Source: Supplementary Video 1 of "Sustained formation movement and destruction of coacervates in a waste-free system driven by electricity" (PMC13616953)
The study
The authors use a cell-free system in which a voltage between two electrodes is the only energy source. A lysine-rich, cysteine-containing peptide (KKKC) is mixed with a polyanion, poly(acrylic acid) (pAA), or with ATP. Coacervates are liquid droplets rich in peptide and anion; here they are generated electrochemically, and the authors study how they behave in the cell.

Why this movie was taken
To compare droplets of different composition under the same field. The paper tests KKKC with pAA or ATP at 1:1 and 2.5:1 positive-to-negative charge ratios. Imaging is bright field, without a fluorescent marker, in a 7.4 mm square well with flat silver electrodes (0.7 V, 0.95 V/cm). Electrodes block the light. The movie is described as real time; a clock in seconds and a 100 µm scale bar are printed. The first and last frames differ in background, so the file probably joins several clips, with the clock possibly restarting; which composition each shows, and which side each electrode is on, is not certain from these frames.

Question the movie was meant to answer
How do the droplets behave in the electric field, and does this depend on their composition?

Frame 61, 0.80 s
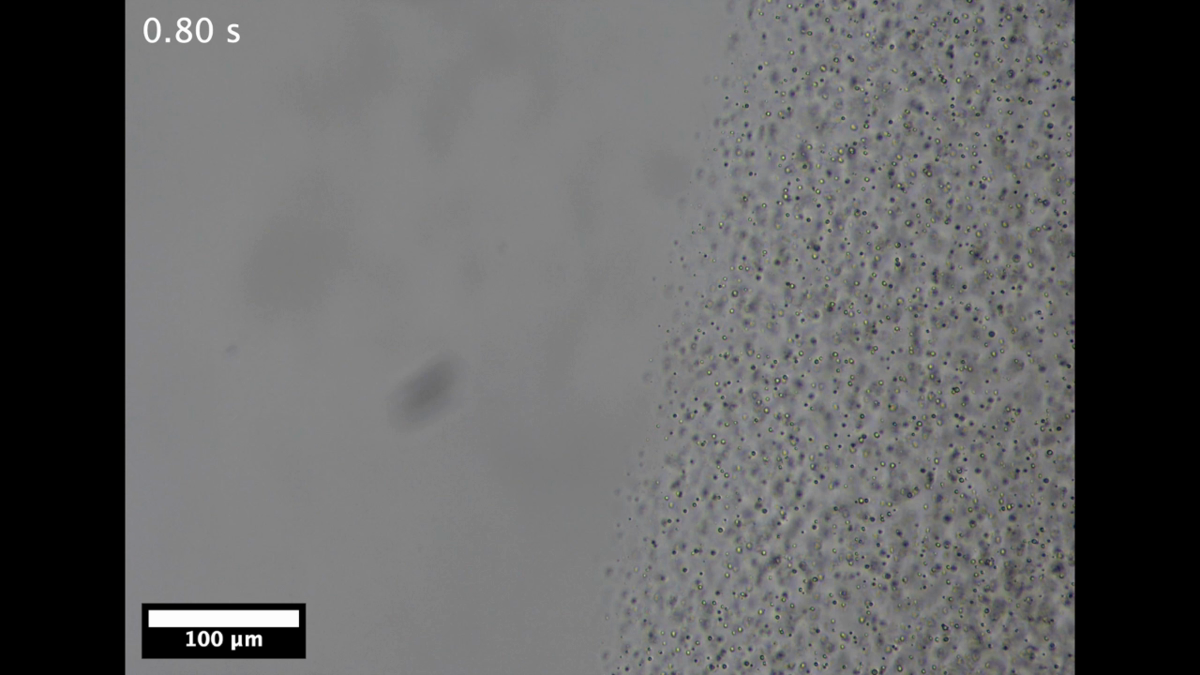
The system is a cell-free mimic of a membraneless organelle: the lysines of KKKC carry positive charge and pair with the carboxylates of pAA or the phosphates of ATP, so that peptide and anion separate from water as liquid droplets. Probably, oxidation at the anode links two peptides through a cysteine disulfide, and the dimer, with twice the lysines, binds the anion more strongly and condenses; reduction would reverse this. The field can also act on finished droplets. Excess peptide (2.5:1) should leave a positive surface charge, while 1:1 droplets should be closer to neutral, although electrode-driven flow could carry droplets too.

The opening card names this clip: KKKC:pAA at 1:1, 0.7 V, 35 min after start, cathode on the left. By then condensation fills only the anode-facing side. Crowded round droplets, mostly a few micrometres across, thin out at an oblique front, beyond which the cathode-facing solution has almost no resolved droplets. That layout fits droplets spreading from the anode, but one frame cannot show whether the front marks where they formed or how far they have been swept. Sharp and blurred droplets together show a suspension with depth. Few touch, so extensive fusion has not occurred.

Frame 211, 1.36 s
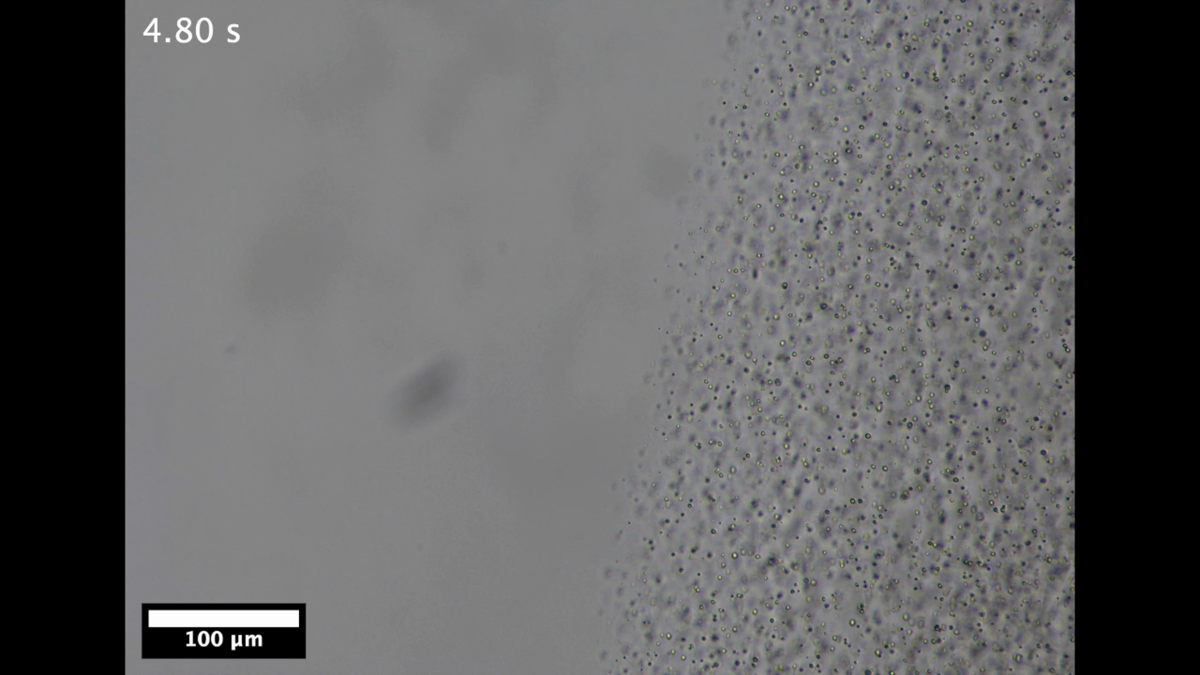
The 1:1 KKKC:pAA droplets are being carried toward the cathode, into the clear solution, but the front itself does not measurably advance. Over 4 s on the printed clock, droplets deeper in the suspension shift together by about 4 µm, roughly 1 µm/s, while those at the very edge barely move. Their shared direction is unlike Brownian jitter, which would scatter neighbours in different directions. (At an ordinary 30 frames per second the clock is close to real time, so speeds use it.)

Cathode-ward drift is what a net positive surface would give, so these droplets may hold some excess lysine although they were mixed at charge balance. By the formula for rigid particles, this speed at 0.95 V/cm needs only about 15-20 mV, a modest potential, so electrophoresis is plausible; electrode-driven flow is not excluded. The slowing toward the edge argues against one uniform velocity: perhaps the flow turns in depth there, or local field and ionic conditions weaken the drift. Droplets show no clear growth, fusion or dissolution, so transport dominates.

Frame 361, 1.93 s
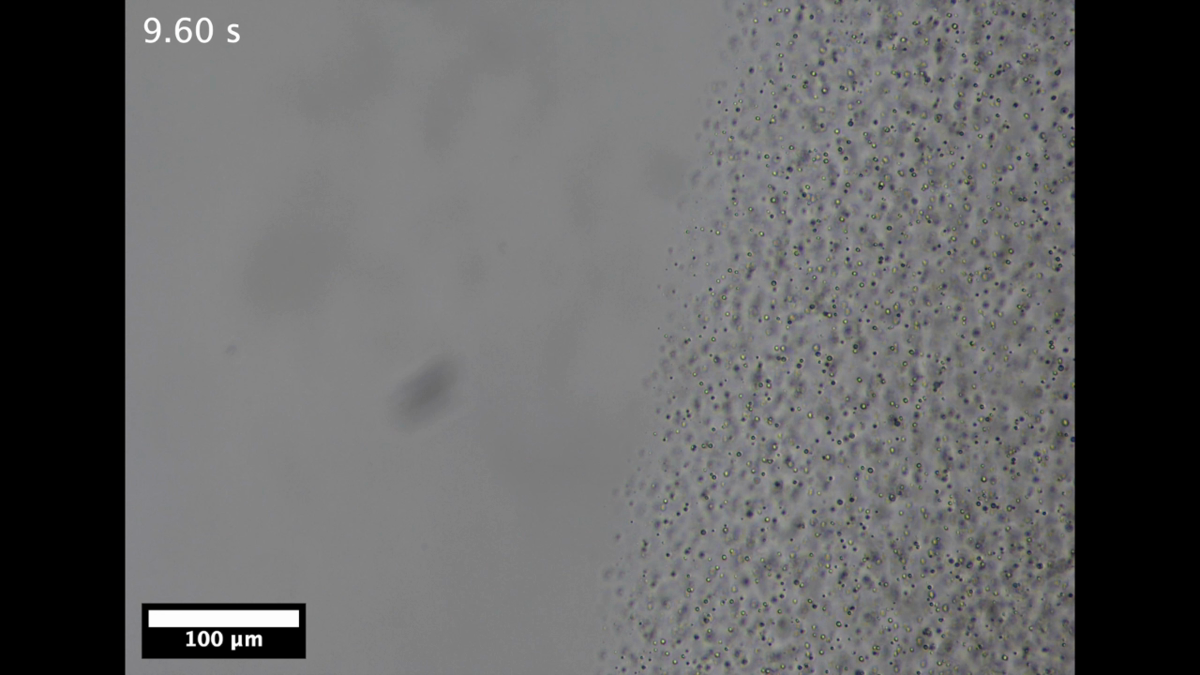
The 1:1 KKKC:pAA droplets keep drifting toward the cathode at a nearly constant rate. Most droplets in the suspension move about 6 µm over 4.8 s on the printed clock, a little over 1 µm/s, in small, even steps. Droplets this small stop almost at once in water when the push ends, so even motion means the drive persists 35 min into the run, with no sign that electrode polarization has shut it off. This still does not separate electrophoresis from fluid flow.

The front creeps by at most a few micrometres, and droplets at its edge move at half the interior speed or less. The arriving material does not visibly pile up there, but a few micrometres of travel would crowd the suspension only slightly, so compression is as possible as flow turning in depth or local dissolution. No droplet can be seen dissolving.

Sizes remain similar and I see no clear fusion, even where droplets touch or overlap in projection. Droplets carried along together rarely collide, and any residual surface charge would probably also keep them apart.

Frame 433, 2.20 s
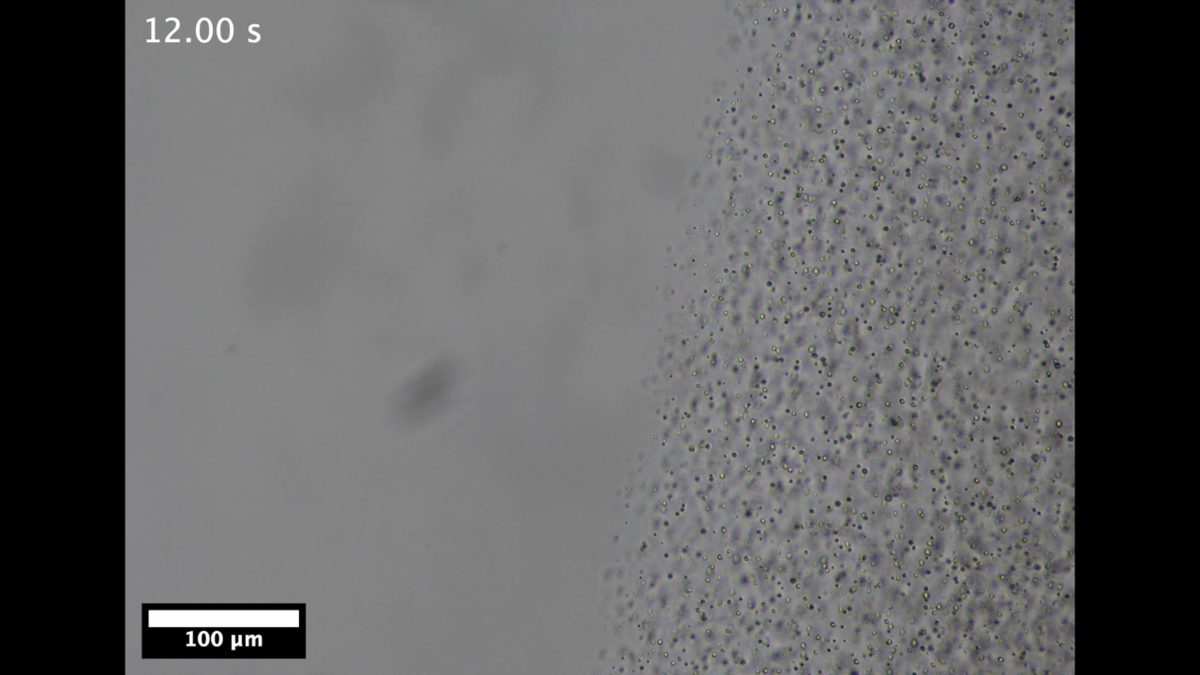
The drive persists, and the 1:1 KKKC:pAA droplets slow only in the last stretch before the front. Over 2.4 s on the printed clock, in which one clock step repeats the previous image, typical droplets behind the front move about 2 µm toward the cathode. Their speed is nearly the same from far inside the suspension to within roughly 55 µm of the front; from there it falls by about half, and by more at the very edge.

The suspension is therefore converging by about 1% per second in that narrow zone, too little to see as crowding yet, so the lack of pile-up does not require dissolution. Identical droplets in a uniform field would not slow this way. Either recirculating fluid turns out of the focal plane near the front, or a gradient in ions or pH set up by the electrodes weakens the local field or the droplets' charge there; both are guesses. I see no clear fusion or change in size.

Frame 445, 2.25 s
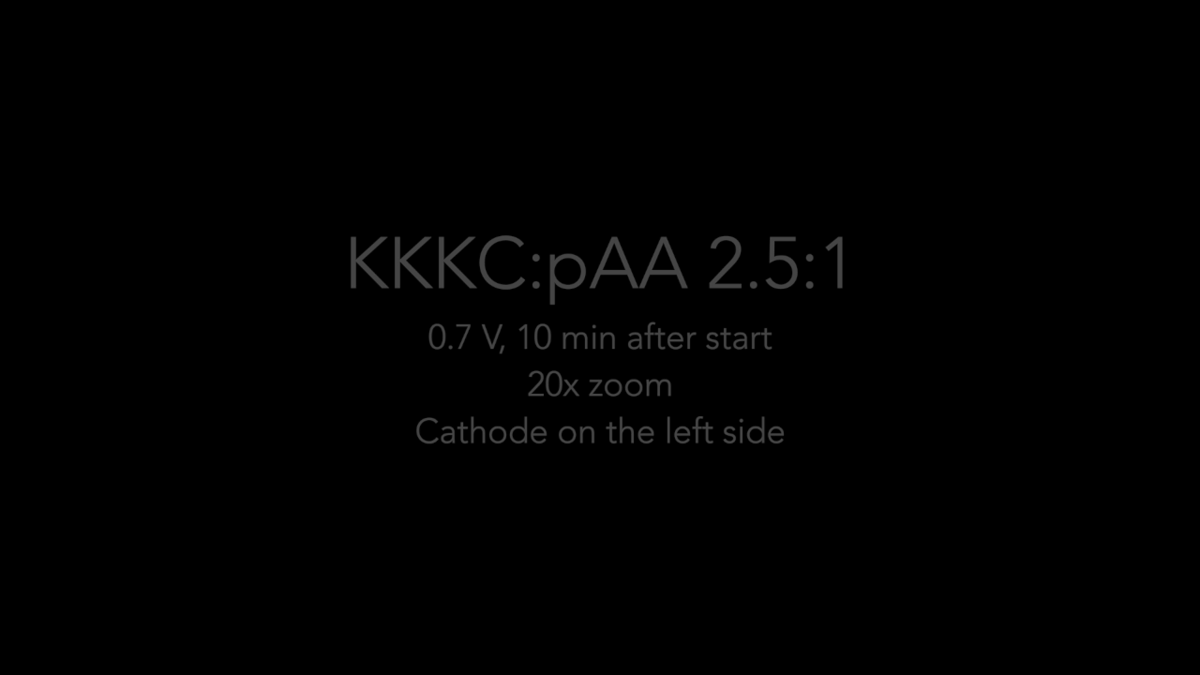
The 1:1 KKKC:pAA droplets have left view and a second experiment begins, so nothing here is a response of the droplets: the card names KKKC:pAA at 2.5:1, 0.7 V, 10 min after start, cathode on the left. The anion, voltage, magnification and polarity match the first clip, but charge ratio and elapsed time (10 instead of 35 min) change together.

The first clip's drift was cathode-ward, as for positive droplets. More excess lysine should make the next droplets more positive, and electrophoresis would then carry them toward the cathode faster; motion toward the anode would point to negative charge or to fluid flow. Thiol oxidation belongs to the anode, so if disulfide formation drives condensation, droplets should arise from that side. In 10 min, small ions and peptide diffuse roughly a millimetre, so electrode products could have set up local gradients without evening out across the 7.4 mm well.

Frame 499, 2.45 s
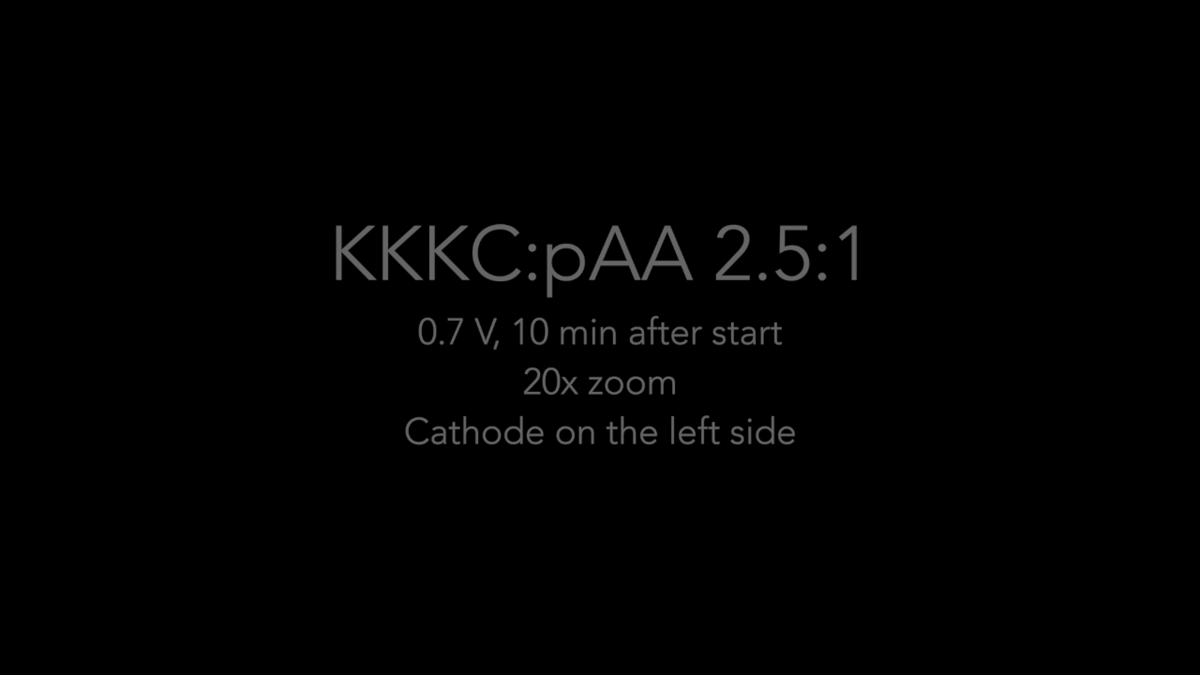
No droplets are in view during this interval. The card with the 2.5:1 KKKC:pAA conditions simply stays up and fades, so it says nothing new about motion, charge or condensation, and the break is not a pause in the chemistry.

The stated magnification does limit what the coming clip can show. A 20x field covers only a small part of the 7.4 mm well, so knowing that the cathode is on the left gives the field direction but not the distance to either electrode. That distance matters because ions, pH and oxidized peptide probably vary along the well after 10 min. A difference in drift from the first clip could therefore reflect position as well as composition.

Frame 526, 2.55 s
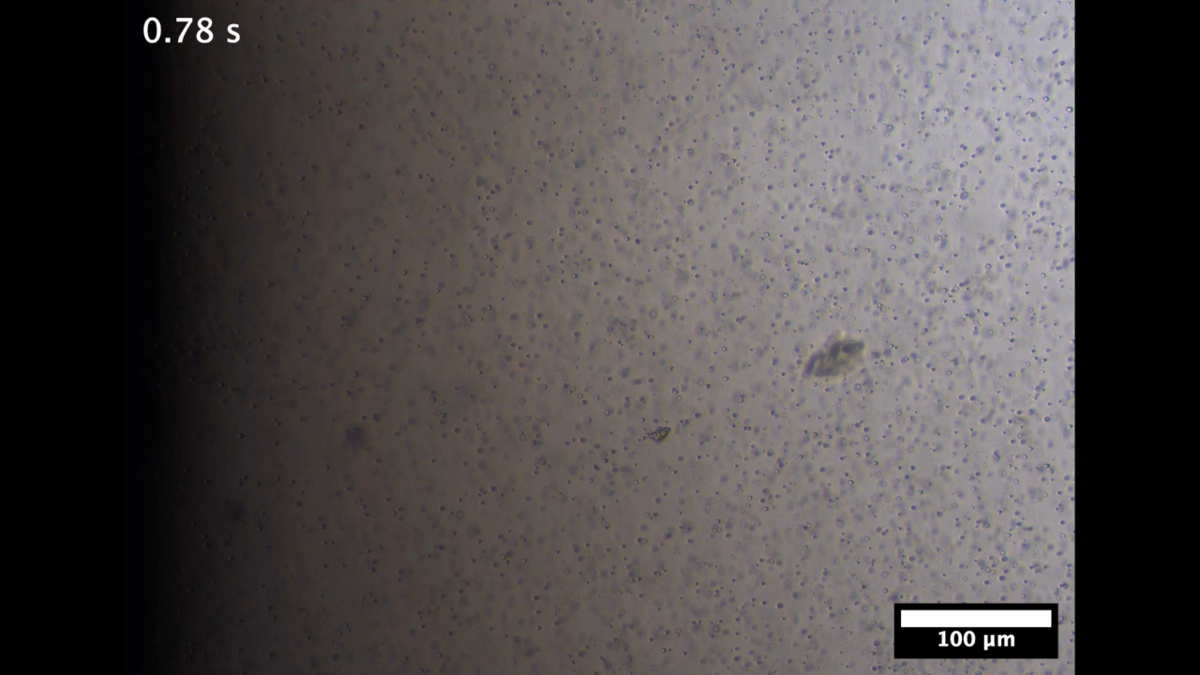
The 2.5:1 KKKC:pAA mixture has condensed throughout the visible solution. Separate round droplets, mostly a few micrometres across, extend without a sharp front into the dark edge at the cathode side. That edge is probably the cathode's shadow, so the distance my last note called unknown is likely just tens to hundreds of micrometres for this clip.

Droplets this close to the cathode complicate the idea that all of them start at the anode: at the first clip's 1 µm/s, 10 min covers only about 0.6 mm of the 7.4 mm well. They may have travelled faster, existed before the voltage, or condensed locally, perhaps as cathodic reactions raise pH and deprotonate more pAA carboxylates. These are guesses.

The clock stays at 0.78 s and the droplets hold their positions, so this is a frozen image and says nothing yet about drift or charge. The larger irregular bodies do not look like liquid droplets.

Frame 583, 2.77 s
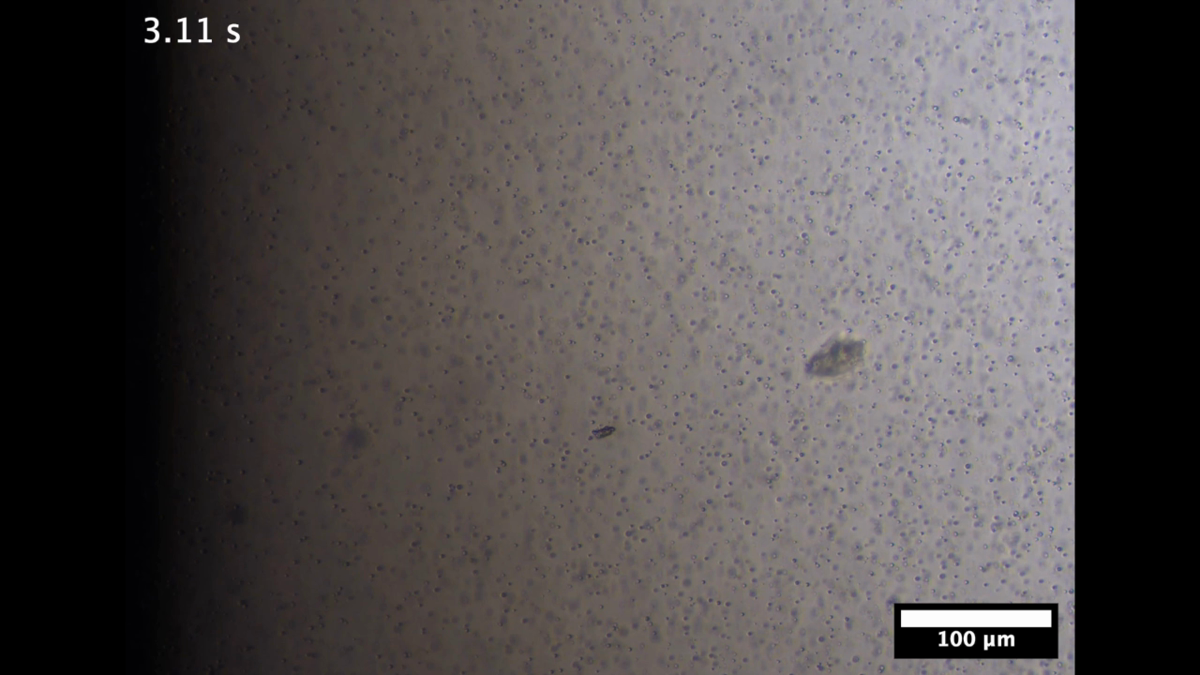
The 2.5:1 KKKC:pAA droplets are now being carried toward the cathode, many times faster than the 1:1 droplets, and they slow as they approach it. By the printed clock, droplets beside the cathode's shadow move at about 8 µm/s; those a few hundred micrometres away move at 15-20 µm/s, and one bright droplet farthest out exceeds 30 µm/s. The small irregular body travels at about 16 µm/s, the same as the droplets around it, and changes outline, probably by tumbling. The large body stays fixed, probably stuck to the glass, so the motion is not stage drift.

The direction is what excess lysine predicts. But a solid-looking body keeping pace with droplets points to moving fluid, and slowing toward the cathode is what liquid does as it nears a wall and turns aside. A steeper field near the cathode would speed droplets up instead; rising ion content there could slow them. Drift therefore does not prove positive charge. At these speeds droplets could cross much of the well within 10 min, which weakens my travel-time objection to an anodic origin. I see no clear fusion, and the shadow hides whether droplets collect at the cathode.

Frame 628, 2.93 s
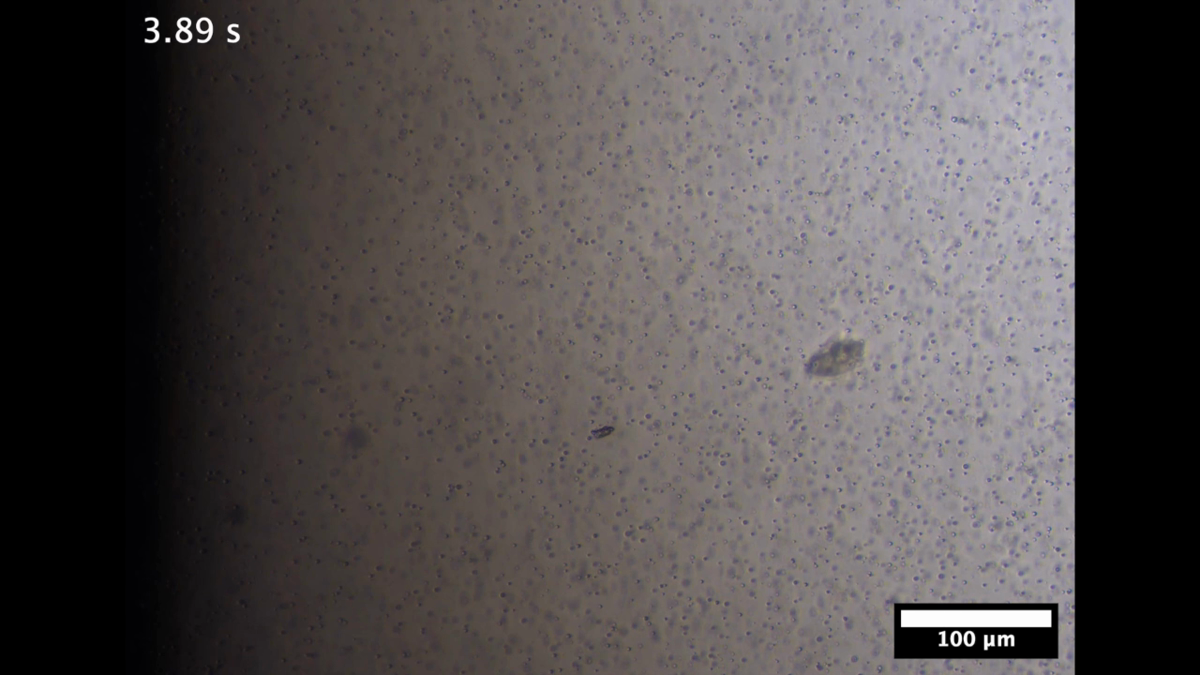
The 2.5:1 KKKC:pAA suspension barely moves across this clock step of 0.78 s, but this is not a stall. Droplets, touching pairs and the small irregular body all shift together toward the cathode by only about 0.5-1 µm, more the farther they are from it. That is the same pattern as the fast drift in my last note at roughly one-fourteenth of its usual step, so this image was probably taken a small fraction of a second after the previous one while the printed clock advanced a full step.

No separate population of stuck droplets appears: sharp and blurred droplets, at different depths, move alike. There is thus no sign here that excess lysine is gluing droplets to the negatively charged glass. The step adds nothing on droplet charge. Sizes look unchanged, with no clear fusion, even in pairs that stay in contact.

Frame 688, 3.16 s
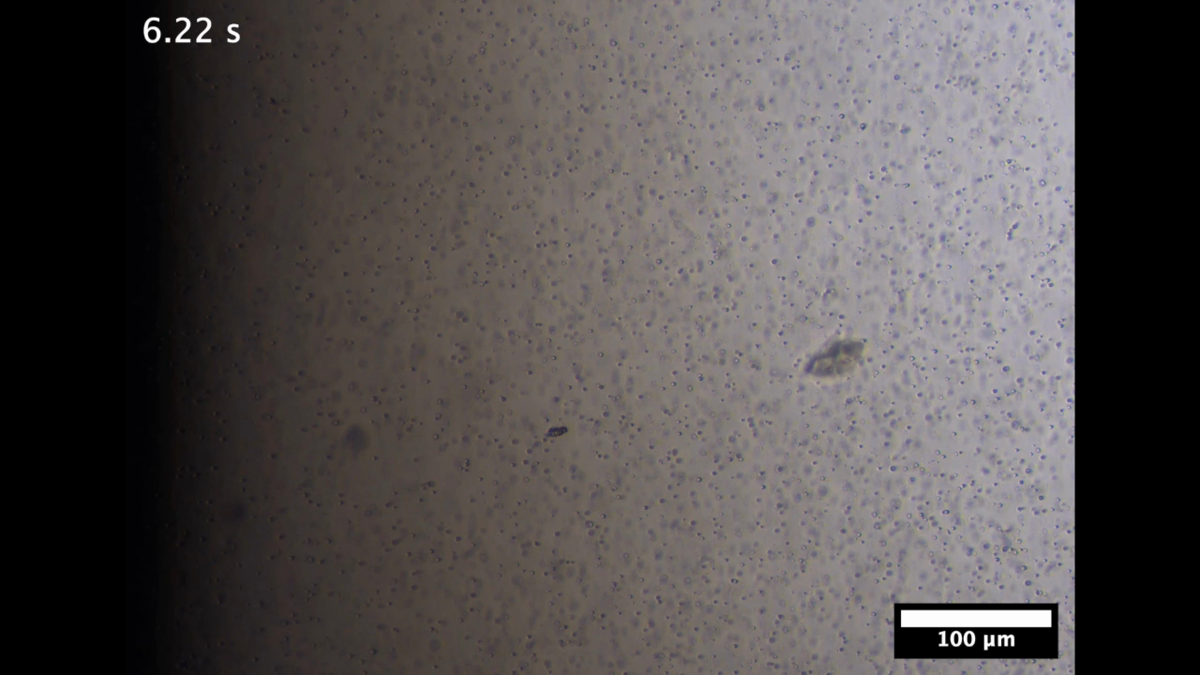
The 2.5:1 KKKC:pAA suspension is streaming toward the cathode. The small irregular body travels about 31 µm in 2.33 s on the printed clock, in nearly even steps (roughly 13 µm/s), a little slower than when it was farther from the cathode. The droplets around it move at about the same speed, those farther from the cathode faster and those nearer it more slowly. The large body, probably attached to the glass, stays put.

For a rigid particle, 13 µm/s would need a surface potential near 200 mV at the nominal 0.95 V/cm, which is implausible. Coacervate droplets can exceed that formula because their surfaces flow, and in other work larger ones migrate faster (PMC11053090); but a solid body would not gain this advantage, yet it keeps pace. Moving fluid probably carries both, with positive droplet charge perhaps adding to it. In a closed well, liquid should return at another depth, though I cannot see that. Touching droplets do not visibly round up into one, so fast transport is not producing obvious fusion.

